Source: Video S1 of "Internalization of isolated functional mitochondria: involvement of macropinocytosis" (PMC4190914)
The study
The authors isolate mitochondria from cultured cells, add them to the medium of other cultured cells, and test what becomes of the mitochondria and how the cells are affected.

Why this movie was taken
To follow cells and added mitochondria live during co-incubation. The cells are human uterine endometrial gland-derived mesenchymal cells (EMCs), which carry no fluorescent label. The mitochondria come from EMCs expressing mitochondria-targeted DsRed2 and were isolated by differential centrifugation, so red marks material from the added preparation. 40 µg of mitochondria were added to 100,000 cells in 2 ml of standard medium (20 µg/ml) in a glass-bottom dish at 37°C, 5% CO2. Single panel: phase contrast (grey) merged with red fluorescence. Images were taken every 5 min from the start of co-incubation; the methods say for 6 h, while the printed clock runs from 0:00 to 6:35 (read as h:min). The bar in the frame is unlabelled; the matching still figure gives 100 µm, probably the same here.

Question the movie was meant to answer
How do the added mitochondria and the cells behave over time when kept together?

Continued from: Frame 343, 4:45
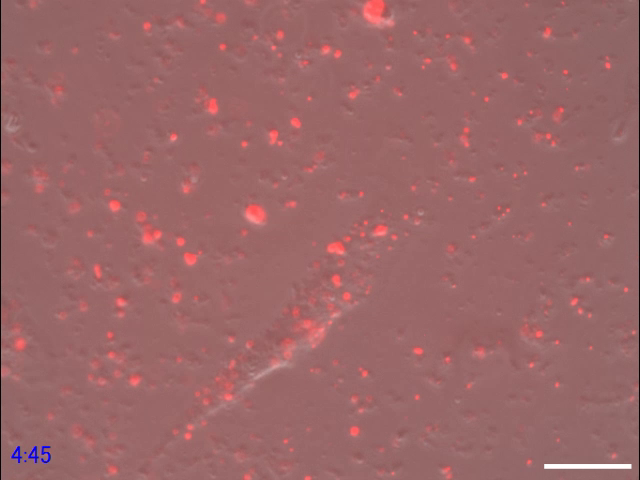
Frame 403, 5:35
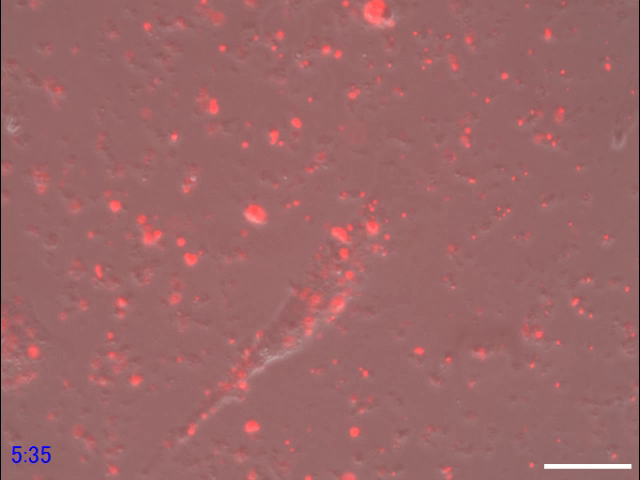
The EMC is probably becoming polarised, its body shifting toward the broad upper sheet while the lower end narrows into an attached tail. Label moved unevenly along the cell: the patch consolidated into one compact mass and travelled about 30-35 µm toward that sheet, bodies low on the flank about 20 µm, and those at the tail only a few. The tail therefore still seems anchored, weakening the retraction I suggested at 4:45. The upper flank bulged outward and a straight border appeared opposite it, as expected if actomyosin is drawing the body forward.

At the sheet, the clump moved about 15 µm outward, and two small bodies ahead of it about 30 µm outward. Bodies on the flank side of the sheet instead moved 25-33 µm sideways in to it, and the farther body about 10 µm toward the clump, while the oval aggregate stayed put. The sheet is thus probably narrowing as its front creeps forward, although no membrane edge is visible. The patch travelled with the cell body, which fits internalised or bound label.

At the field edge, a crowd of granules and label grew and edged inward by about 20 µm, behaving like another cell that has collected label. A large body also settled below the EMC, so delivery continues.

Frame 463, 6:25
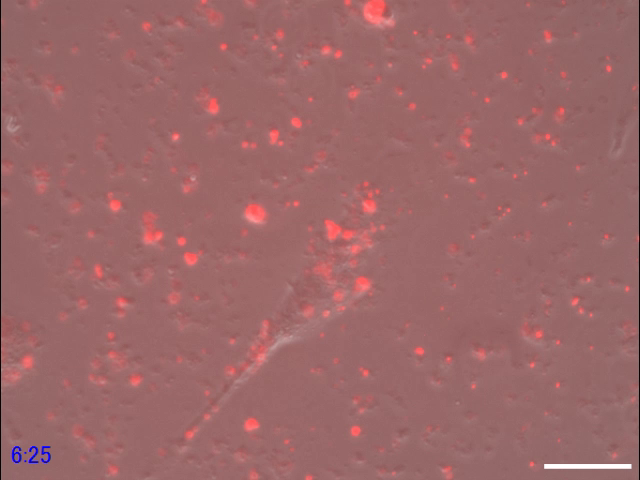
The EMC now appears to be crawling toward its broad upper sheet while a fixed tail stretches behind it, so the polarisation proposed at 5:35 gains support. Labelled bodies on the lower flank moved about 30-40 µm toward the sheet, at a fairly steady 0.5-0.9 µm/min, while the tail tip stayed within a few micrometres and the tail became thinner and straighter. Actin protrusion and adhesion at the front, with actomyosin pulling the body forward, would produce this pattern.

The farther body at the sheet turned from its earlier movement toward the clump and travelled roughly 25 µm outward at a steady 0.5 µm/min, along with its small neighbours, while the oval aggregate stayed put. This suggests an advancing front, although its membrane remains untraceable. A smaller body also moved up to join the clump.

The large patch travelled about 40 µm and by 6:00 sat at a pointed corner of the flank, probably a tensioned adhesion site. Its edge position favours surface attachment there; label over the cell body could be bound or internalised. The label-bearing mass at the field edge drew back after 6:00, carrying its label with it, as a retracting cell would.

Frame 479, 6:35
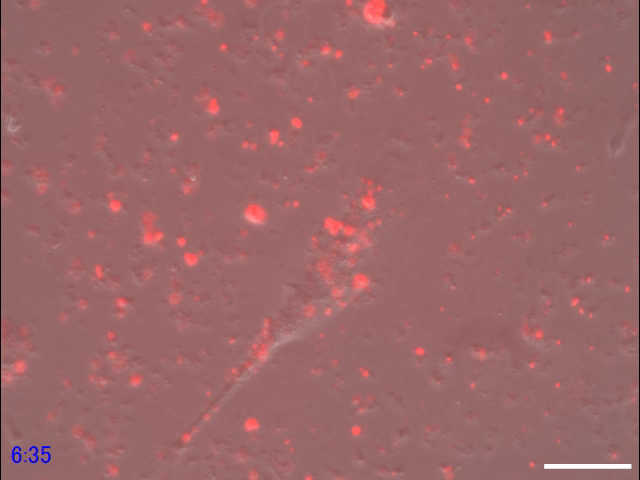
The EMC ends the recording stretched between a slowly advancing upper sheet and a tail that still holds. The farther body and its small neighbours at the sheet crept about 4-5 µm outward, close to their earlier pace, and the clump moved similarly while becoming more compact. Bodies low on the flank followed by 3-4 µm. The oval aggregate stayed put. The labelled body at the tail tip moved roughly 4 µm the opposite way, so the cell lengthened slightly and its rear has not released. Full crawling, with the tail following, therefore remains unshown. The flank's border dimmed, which may reflect thinning, eased tension or focus.

Across 6.5 h, a rounded EMC without distinct label has become elongated, with DsRed2-labelled material along its body, sheet and tail. Passive settling brought material within reach, and adhesion plus cell-driven movement probably gathered it. Some may be internalised, but showing that would need optical sections or removal of surface-bound label; nothing here tests whether those mitochondria still function.

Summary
The system joins passive delivery of mitochondrial material to an actively reshaping EMC. At 0:00 the compact cell carries no distinct DsRed2 signal, and within 15 min it flattens. Away from the cell, distinct labelled bodies rise roughly tenfold by 2:00 and then little, so most visible delivery is early. From about 1:20 the cell moves label itself: bodies beyond its upper margin travel in at 1.2-1.7 µm/min, leaving bare dish, while a patch slides along the flank at similar speed. By 2:05 that flank is taut and curved inward, probably held by actomyosin tension between adhesions. From 2:15 to 4:05 label moves up one side, led by a large clump, and down the other, and a patch gathers over the body. After about 4:10 the flow reverses, and label over the body moves toward a broad upper sheet at roughly 0.5-1 µm/min as the rear narrows into an anchored tail. Throughout, dish-fixed bodies such as the oval aggregate stay put. At 6:35 label lies on sheet, body and tail; net advance is small and the tail has not released.

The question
The movie answers partly. The added mitochondrial material settles, clumps and collects on one living EMC, which spreads, elongates and polarises in its presence. The contrast between 0:00 and 4:05 or 6:35 shows association clearly, and movement with the cell while dish-fixed bodies stay still shows attachment to something the cell moves. A second label-bearing, cell-like mass enters at the field edge from about 4:15 and draws back after 6:00, so gathering is probably not peculiar to one cell. Internalisation is plausible: other human cell lines engulf isolated mitochondria by macropinocytosis (PMC4868981, PMC5634993). But macropinosomes are about 0.2-5 µm (PMC5634993), so the largest clumps here are probably on the surface, and widefield overlap can't separate inside from outside. With one cell fully followed and no untreated control, the movie can't show that the mitochondria changed its behaviour. It doesn't test mitochondrial function either.

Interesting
1. The EMC sweeps part of its surroundings clean. The dish beyond its upper margin was littered until about 1:15; between 1:20 and 2:15 that material moved onto the cell, and the strip stayed bare while distant dish stayed littered. I am fairly sure of the sweeping there, less sure for the strip beside the flank, which was sparse from early on. An unseen thin sheet gathering material unselectively would explain it. Membrane labelling, with inert beads of matching size, would test it.

2. Label moves in opposite directions on the cell's two sides (2:15-4:05), some turning around the upper tip, then reverses after 4:10. Surface-bound beads on 3T3 fibroblasts ride rearward actin flow at about 2.8 µm/min (PMC5299216), so slower cortical flow could do this, as could whole-cell reshaping. I am sure of the movement, unsure of the cause. Imaging actin with myosin II inhibition, plus quenching of surface label, would separate flow, reshaping and uptake.

3. Material apparently beyond the visible margin is pulled in (1:20-2:05, 3:35-5:35), and one such body then moves outward (after 5:35). Thin protrusions may catch it and an advancing sheet then carry it. I am fairly sure of the pulling in, less sure of the means. Fast membrane and actin imaging, with Arp2/3 or formin inhibition, would test this.

